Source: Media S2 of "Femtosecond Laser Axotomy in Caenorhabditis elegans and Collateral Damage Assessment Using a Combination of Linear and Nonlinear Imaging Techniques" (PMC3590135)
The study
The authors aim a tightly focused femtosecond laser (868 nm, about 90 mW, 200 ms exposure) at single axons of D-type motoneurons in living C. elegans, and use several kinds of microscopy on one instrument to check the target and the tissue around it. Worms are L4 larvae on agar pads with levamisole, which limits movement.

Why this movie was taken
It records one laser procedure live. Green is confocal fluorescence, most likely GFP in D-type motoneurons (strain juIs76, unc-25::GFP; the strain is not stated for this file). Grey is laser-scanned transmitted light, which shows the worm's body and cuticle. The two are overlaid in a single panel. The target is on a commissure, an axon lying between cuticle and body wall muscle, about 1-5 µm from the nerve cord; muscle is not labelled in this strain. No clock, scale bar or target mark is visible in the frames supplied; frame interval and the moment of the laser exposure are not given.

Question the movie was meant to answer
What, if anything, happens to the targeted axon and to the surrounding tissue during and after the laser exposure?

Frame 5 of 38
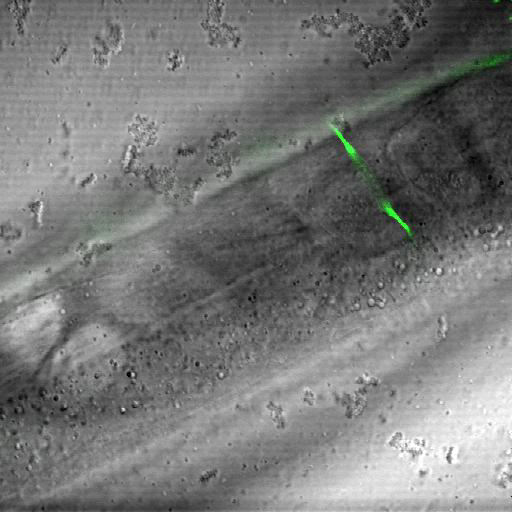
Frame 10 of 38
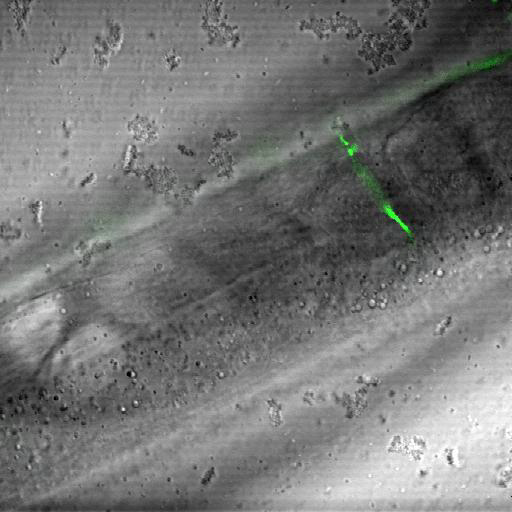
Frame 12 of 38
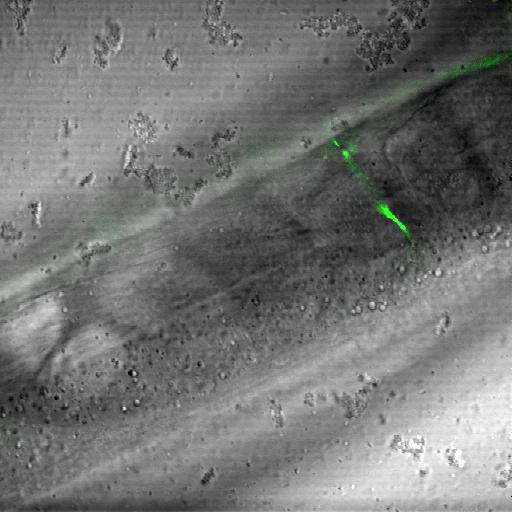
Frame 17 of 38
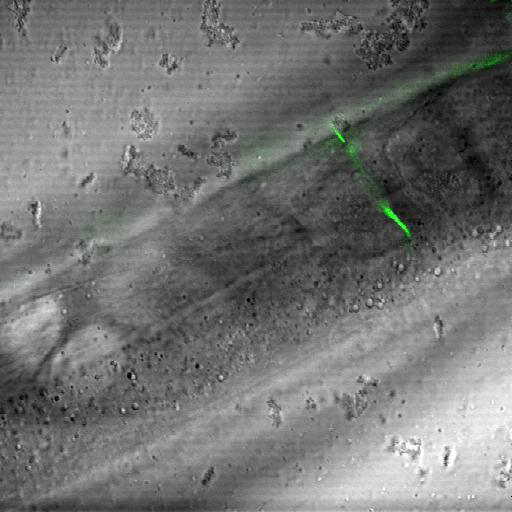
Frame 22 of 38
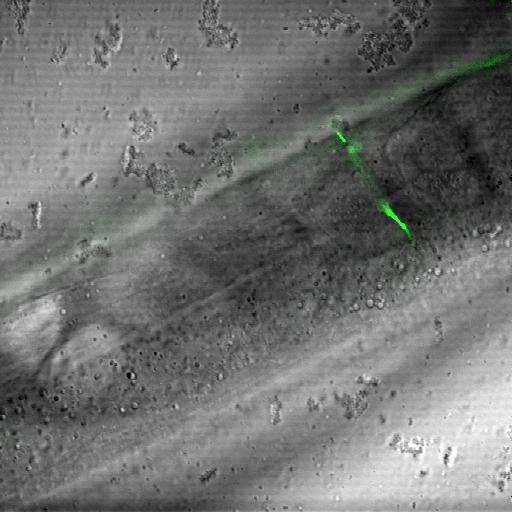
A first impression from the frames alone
Slow travelling displacement of the body wall after a single-axon injury in a levamisole-treated worm. Tissue is drawn toward the wound from frame 10, and the inward bulge moves away along the body until about frame 16 while deposits outside the worm barely move. Propagation is resolved over several frames. If frames are about a second or longer (interval unknown), this is slow for purely electrical spread through coupled muscle. A calcium wave in epidermis or muscle, or slow mechanical relaxation, then becomes a serious alternative; epidermal calcium waves after wounding are known in C. elegans. Excitation of the injured D neuron alone would be expected to release GABA and relax muscle, which fits the contraction-like convergence poorly. The response could therefore report direct involvement of tissue beyond the axon, a sublethal collateral effect that a check for bubbles or rupture would miss.

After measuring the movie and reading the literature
Laser cut sends muscle squeeze along the worm
In one drugged worm, a laser cut of a single nerve fibre was followed by a shortening and inward dent of the body wall that moved away from the cut along one side over about six frames and then mostly relaxed; the authors report contraction and relaxation but not that it travelled, and its cause is untested.

What is missing comes first: no clock, no muscle or calcium label, no unexposed worm, and one worm in which travel could be followed. In the second movie the onset did not travel (0 of 1): nine of ten tracked positions moved in the same frame, although its field is small and a bubble fills part of it. Only its relaxation swept across the field.

Within those limits the first reader's observation holds. The worm is still before the cut, moving less than a tenth of a pixel. In frame 10 the axon is broken and tissue beside it shifts. Over the next six frames the body wall dents inward at a place that moves from the wound toward lower left, and the convergence point moves from +20 to -320 px. The centre of the shortening zone moves likewise, from +31 to -233 px. With the Fig 3 scale bar this is about 14-19 um per frame over some 95 um. The dent mostly relaxes, leaving a one-pixel shift along the body. Drift, refocus and scan distortion cannot give such delays. The travel is seen on one side only; the upper-right side is pulled at once.

I narrow one claim. Constant speed is not shown. Timing by half of each local peak gives a straight line, but fixed thresholds fit square-root spread better. The point of greatest shortening also pauses for three frames, and shortening weakens with distance. Passive or diffusive spread from a contraction at the wound therefore stays open, and 'slow' cannot be judged without a frame interval.

The reader's wider point, that tissue beyond the axon is directly involved, is well supported and already the authors'. Their legend names contraction and relaxation of the muscle cell. SHG of this worm shows disturbed muscle, by eye extending more to the lower left. Table 1 lists fibre disruption in 44 of 56 cuts, and the text expects cuticle or muscle damage even with perfect aim. Muscle contraction is the most likely motor. Calcium, passage between muscle cells and an epidermal trigger are inferences.

The nearest known travelling contraction is the calcium-linked muscle wave of dying worms. What is left as new is modest: in one levamisole-treated worm, a local laser injury was followed by a mostly reversible contraction-like displacement that moved along the body, which the paper's text and the figures I viewed (Figs 2, 3, 4, Table 1) do not describe. Repeating it with a muscle calcium reporter and recorded times would decide whether it is a wave.

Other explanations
1. Drift, stage motion or whole-image refocus: rejected (0.02); motion varies with place and is delayed by up to five frames.
2. Scan-line distortion: rejected (0.01); at most about 0.3 frame.
3. Passive recoil or viscoelastic spread from a contraction or release at the wound: not excluded (0.2). For: square-root fits at fixed thresholds, falling strain, lasting shift. Against: the dent grows from 1.7 to 3.3 px before falling, and the shortening zone leaves the wound.
4. Residual neurally driven bend: possible (0.1). For: one-sided bending. Against: complete stillness before and onset within one frame of the cut.
5. Epidermal calcium wave as trigger: possible (0.1); epidermis is not labelled, and it is not known to me as a fast contractile tissue (inference).
6. Gut or internal pressure pulse: possible contributor (0.1); edge, muscle and gut bands move together.
7. Bubble expansion: none seen in S2; present in S1, where displacement outlasts it.
Several can act together, so these do not sum to one.

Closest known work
Nearest for this event: PMC3590135 (opened, the source). Same movie; reports muscle contraction, relaxation and damage. Left as new: the displacement moves along the body, its direction and speed per frame.
Nearest for a travelling contraction: PMC5863043 (opened, passages). A body wall muscle contraction wave with muscle calcium in dying C. elegans. Same tissue and a travelling contraction; differs in being organism-wide, tied to death, and triggered by tBOOH, heat or age. Levamisole pre-treatment reduces it. Left as new: a local laser trigger and mostly reversible response over about 95 um in a levamisole-treated worm.
PMC7855202 (opened, passages): epidermal wound calcium within milliseconds to seconds; no muscle contraction wave in the passages read.
PMC3358320 (opened, passages): calcium in the cut neuron; no muscle contraction wave in the passages read.
PMC3793928 and PMC5560802 (abstracts only): muscle electrical coupling; heat-released muscle calcium.

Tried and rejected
Global phase correlation hides the local motion. Row profiles gave no flash band to calibrate time. My first claim of near-constant speed, excluding diffusive spread, is withdrawn: fixed thresholds favour square-root spread. Large arrows near the worm edge in frames 11-12 and around loose particles are mis-matches and were not used. Travel in S1 was tested and not found at onset. The reader's GABA argument cannot be tested here. 'Sublethal' is also untested: no survival is recorded for this worm.

